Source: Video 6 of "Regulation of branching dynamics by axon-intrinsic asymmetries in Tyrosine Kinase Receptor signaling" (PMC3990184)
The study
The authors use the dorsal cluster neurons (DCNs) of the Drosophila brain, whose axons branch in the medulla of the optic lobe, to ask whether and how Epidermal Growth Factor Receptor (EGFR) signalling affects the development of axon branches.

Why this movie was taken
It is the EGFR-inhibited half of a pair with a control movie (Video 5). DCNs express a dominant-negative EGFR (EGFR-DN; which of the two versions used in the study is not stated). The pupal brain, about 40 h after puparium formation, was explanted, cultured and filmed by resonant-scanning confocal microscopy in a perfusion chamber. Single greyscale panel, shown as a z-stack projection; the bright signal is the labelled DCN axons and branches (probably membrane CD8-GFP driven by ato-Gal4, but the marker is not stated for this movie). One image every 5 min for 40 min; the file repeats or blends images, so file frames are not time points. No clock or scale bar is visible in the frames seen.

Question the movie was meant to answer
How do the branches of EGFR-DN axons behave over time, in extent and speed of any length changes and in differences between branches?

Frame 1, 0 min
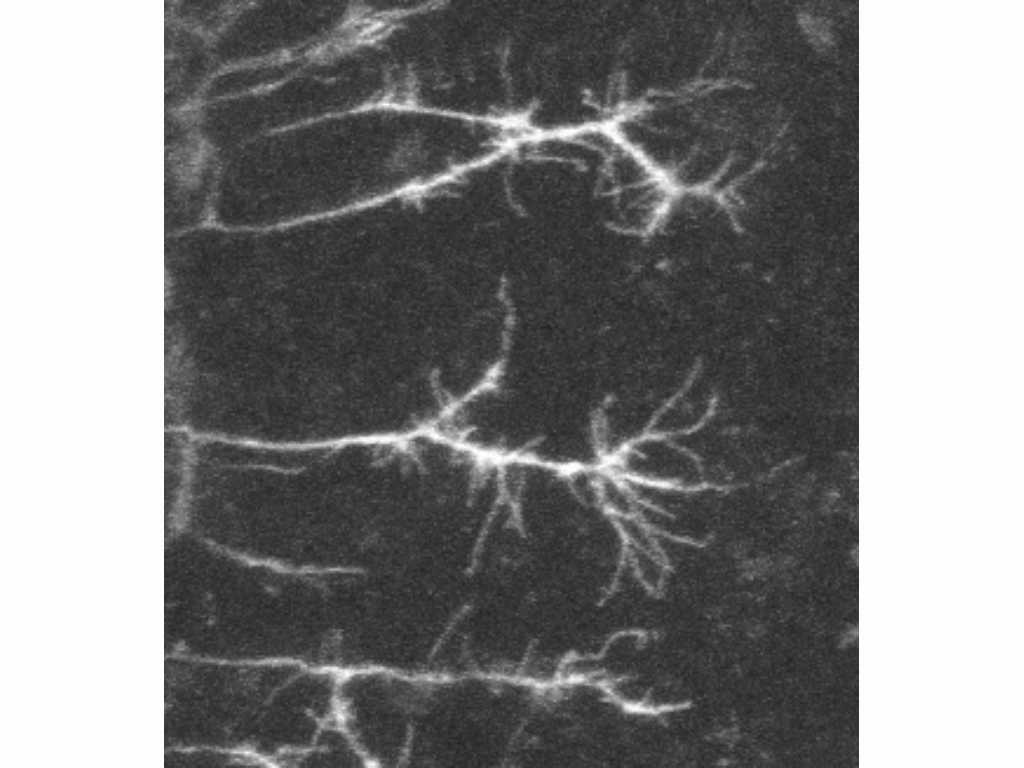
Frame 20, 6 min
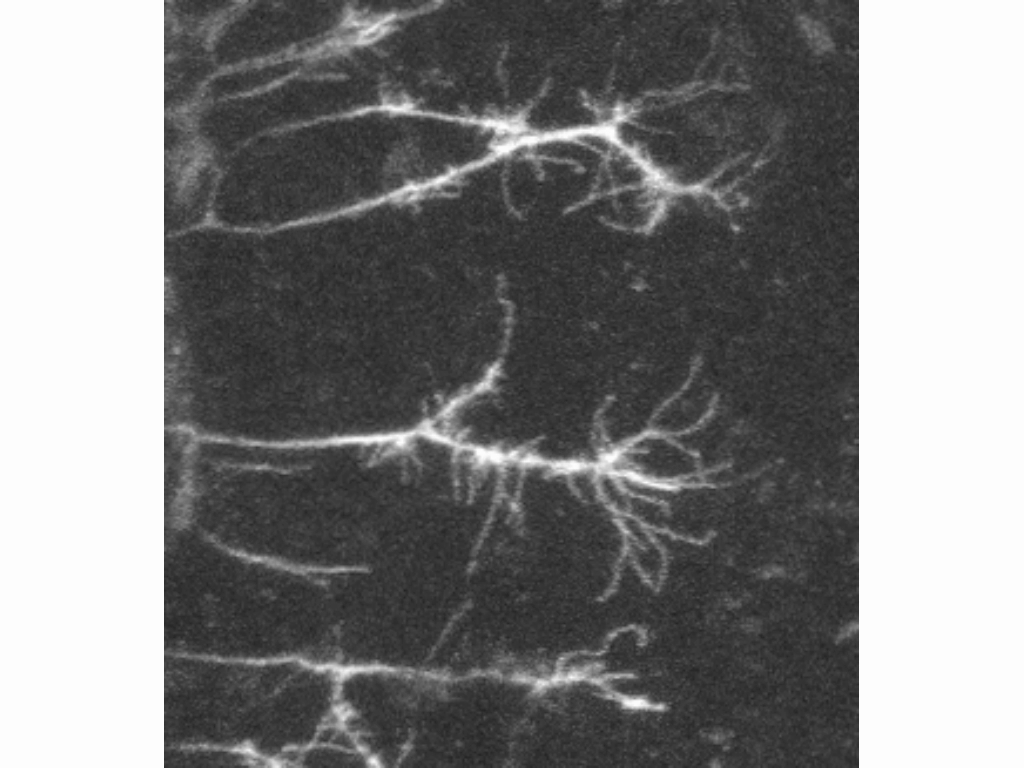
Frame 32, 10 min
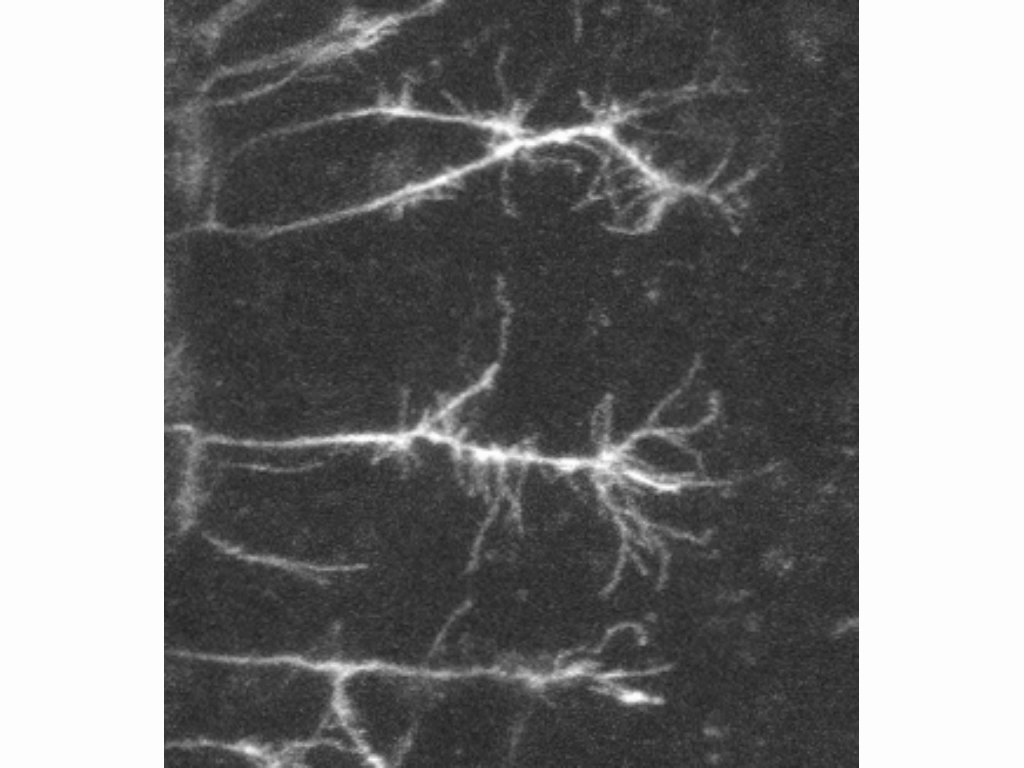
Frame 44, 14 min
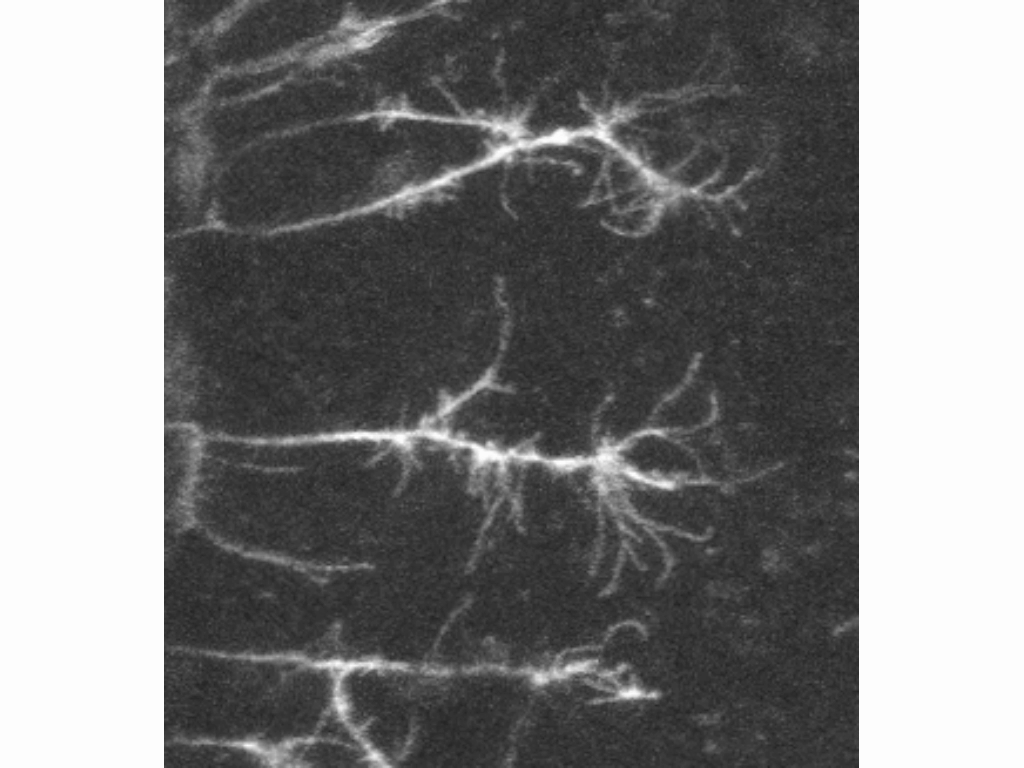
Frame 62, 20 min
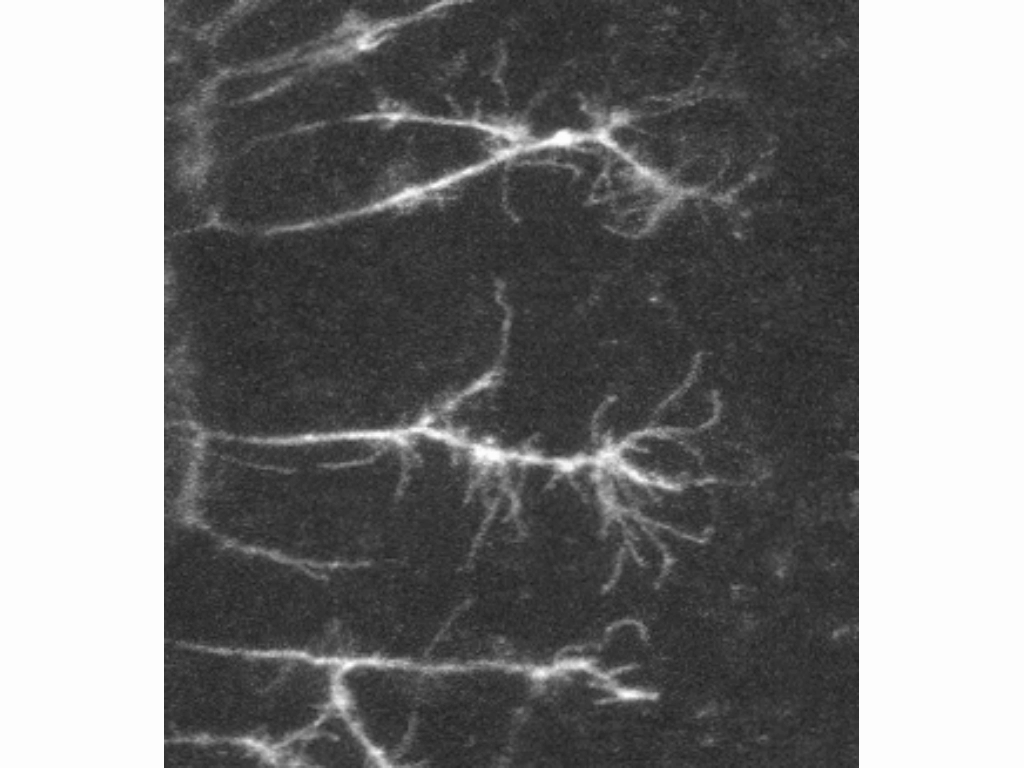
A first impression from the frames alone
Long branches hold their reach while short twigs on the same axons turn over between images. The middle axon's long side branch and its two long upward terminal branches end almost where they began, while short twigs at the forks, the side-branch bend and the downward spray appear and vanish throughout. In the control, by the notes, long branches visibly extend and retract. Inference: full EGFR activity may be needed mainly to let longer branches change length, and less for filopodium-like turnover. This selective loss would be missed by an overall measure of changing area, which the notes found to overlap between genotypes.

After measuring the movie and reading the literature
Most EGFR-blocked branches hold while twigs flicker
In one fly brain with a growth-factor receptor blocked in these neurons, 9 of 10 hand-chosen branches on one axon kept nearly the same reach all movie while small twigs came and went, but whether the block spares the twigs cannot be decided, because two comparison movies give different answers.

Dorsal cluster neuron axons make too many branches and then prune them. The first reader saw that with EGFR inhibited long branches keep their reach while twigs turn over, and proposed that EGFR matters mainly for long branches.

First, what cannot be tested: selectivity needs several brains per genotype, and there is one EGFR-DN brain. Cause and cytoskeletal mechanism are also untested in this movie.

What is seen is sound. On one EGFR-DN axon, 9 of 10 hand-chosen branches vary by only 1.9-6.5 px over 20 images, though one of the nine shortens steadily by 16 px. The two upward branches keep their hooked shapes. The tenth, a thin rightward tip, moves. The same method follows a control branch growing 64 px in two images and retracting. Matching control images to the paper's figure implies 5 min per image and about 95 min in all. Twigs at the fork, bend and shaft visibly come and go, though a noise simulation finds only 56% of short tips again, so their turnover is exaggerated in automated counts.

What it means is undecided. Against the matched control, at the middle threshold, both short tips (0.42 v 0.15) and long tips (0.65 v 0.29) are found again more often in EGFR-DN, and the length-by-genotype interaction is near zero, also after noise and magnification corrections. That points to a general slowing, the paper's own conclusion. But three results go the other way. At a stricter threshold the interaction rises to about 1. The two control axons disagree, and at that threshold one has twigs as steady as any EGFR-DN axon. And in Video 7, where EGFR-GFP is expressed in wild type, twigs are about as steady as EGFR-DN twigs, while long tips at 30 min are held less (0.12-0.31 v 0.54). That fits the first reader's idea, but Video 7 differs in stage, label and processing.

I therefore withdraw a firm rejection. General slowing remains the simplest account, with more static and more microtubule-containing filopodia reported in culture; selectivity keeps about one chance in four, and a difference in arbor maturity is a real alternative. Stable and transient filopodia also coexist in fly R7 cells.

The reduced dynamics are already in the source; only the split by length is not. Video 6 also does not look like Fig 7D, which its legend names. Tracking in 3D across brains matched for stage and branch thickness would decide.

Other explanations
1. Length-selective need for EGFR (first reader), about 25%. FOR: middle axon long tips at the noise ceiling, short ones below (ratio 1.11 v 0.70); all three EGFR-DN axons favour long at threshold 0.15; Video 7 comparison at 30 min. AGAINST: ceiling-normalised top axon shows none (0.77 long v 0.82 short), bottom little (0.73 v 0.65); interaction near zero at thresholds 0.10 and 0.12; Video 7 differs in microscope settings, deconvolution, stage and label.

2. Maturity or thickness rather than genotype, about 20%. FOR: Video 6 arbors are more branched; in Video 7 some thick branches hold by eye. AGAINST: Videos 5 and 6 are both labelled about 40 h, and Video 7, branched and at 45% APF, still holds fewer long tips at 30 min.

3. Scale, threshold or projection, about 5% as sole cause. FOR: thin branches are about 1.7 times wider in Video 6; results shift with threshold. AGAINST: greater magnification would make movement look larger, and the still branches are visible by eye.

4. Poor health or photodamage, about 5%. FOR: fading. AGAINST: branches are still from the first images while twigs keep changing.

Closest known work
PMC3990184 (source, opened in parts): nearest. Same neurons and manipulation, reduced branch dynamics and more static filopodia. Left as new: only the split by length, which is unresolved.
PMC4728134 (opened at passages): fly R7 growth cones have transient (<8 min) and stable (>60 min) filopodia together; different neuron, and the passages read involve no EGFR manipulation.
PMC10472837 (opened at passages): later Egfr role in DCN synapse stability; not branch length.
PMC4801415, PMC8714070 (abstract openings only): branch dynamics and stability in other neurons.

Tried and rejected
My first conclusion, that EGFR-DN twigs are generally steadier than control ones and so the length-selective idea fails, is withdrawn: it depends on threshold, on one control axon, and fails against Video 7. Stated timing rejected for the control by match to Fig 7C and, by inference, for Video 6. Blending rejected. Drift removed by local registration. Control upper-left branch tracking failed (jumped to a neighbour); two twig ROIs caught the shaft; none used. Automatic reading of the Video 7 scale bar failed, so its pixel size (about 0.084 um) is by eye; no noise ceiling was simulated for Video 7. No micrometres given for Video 6, which has no scale bar.

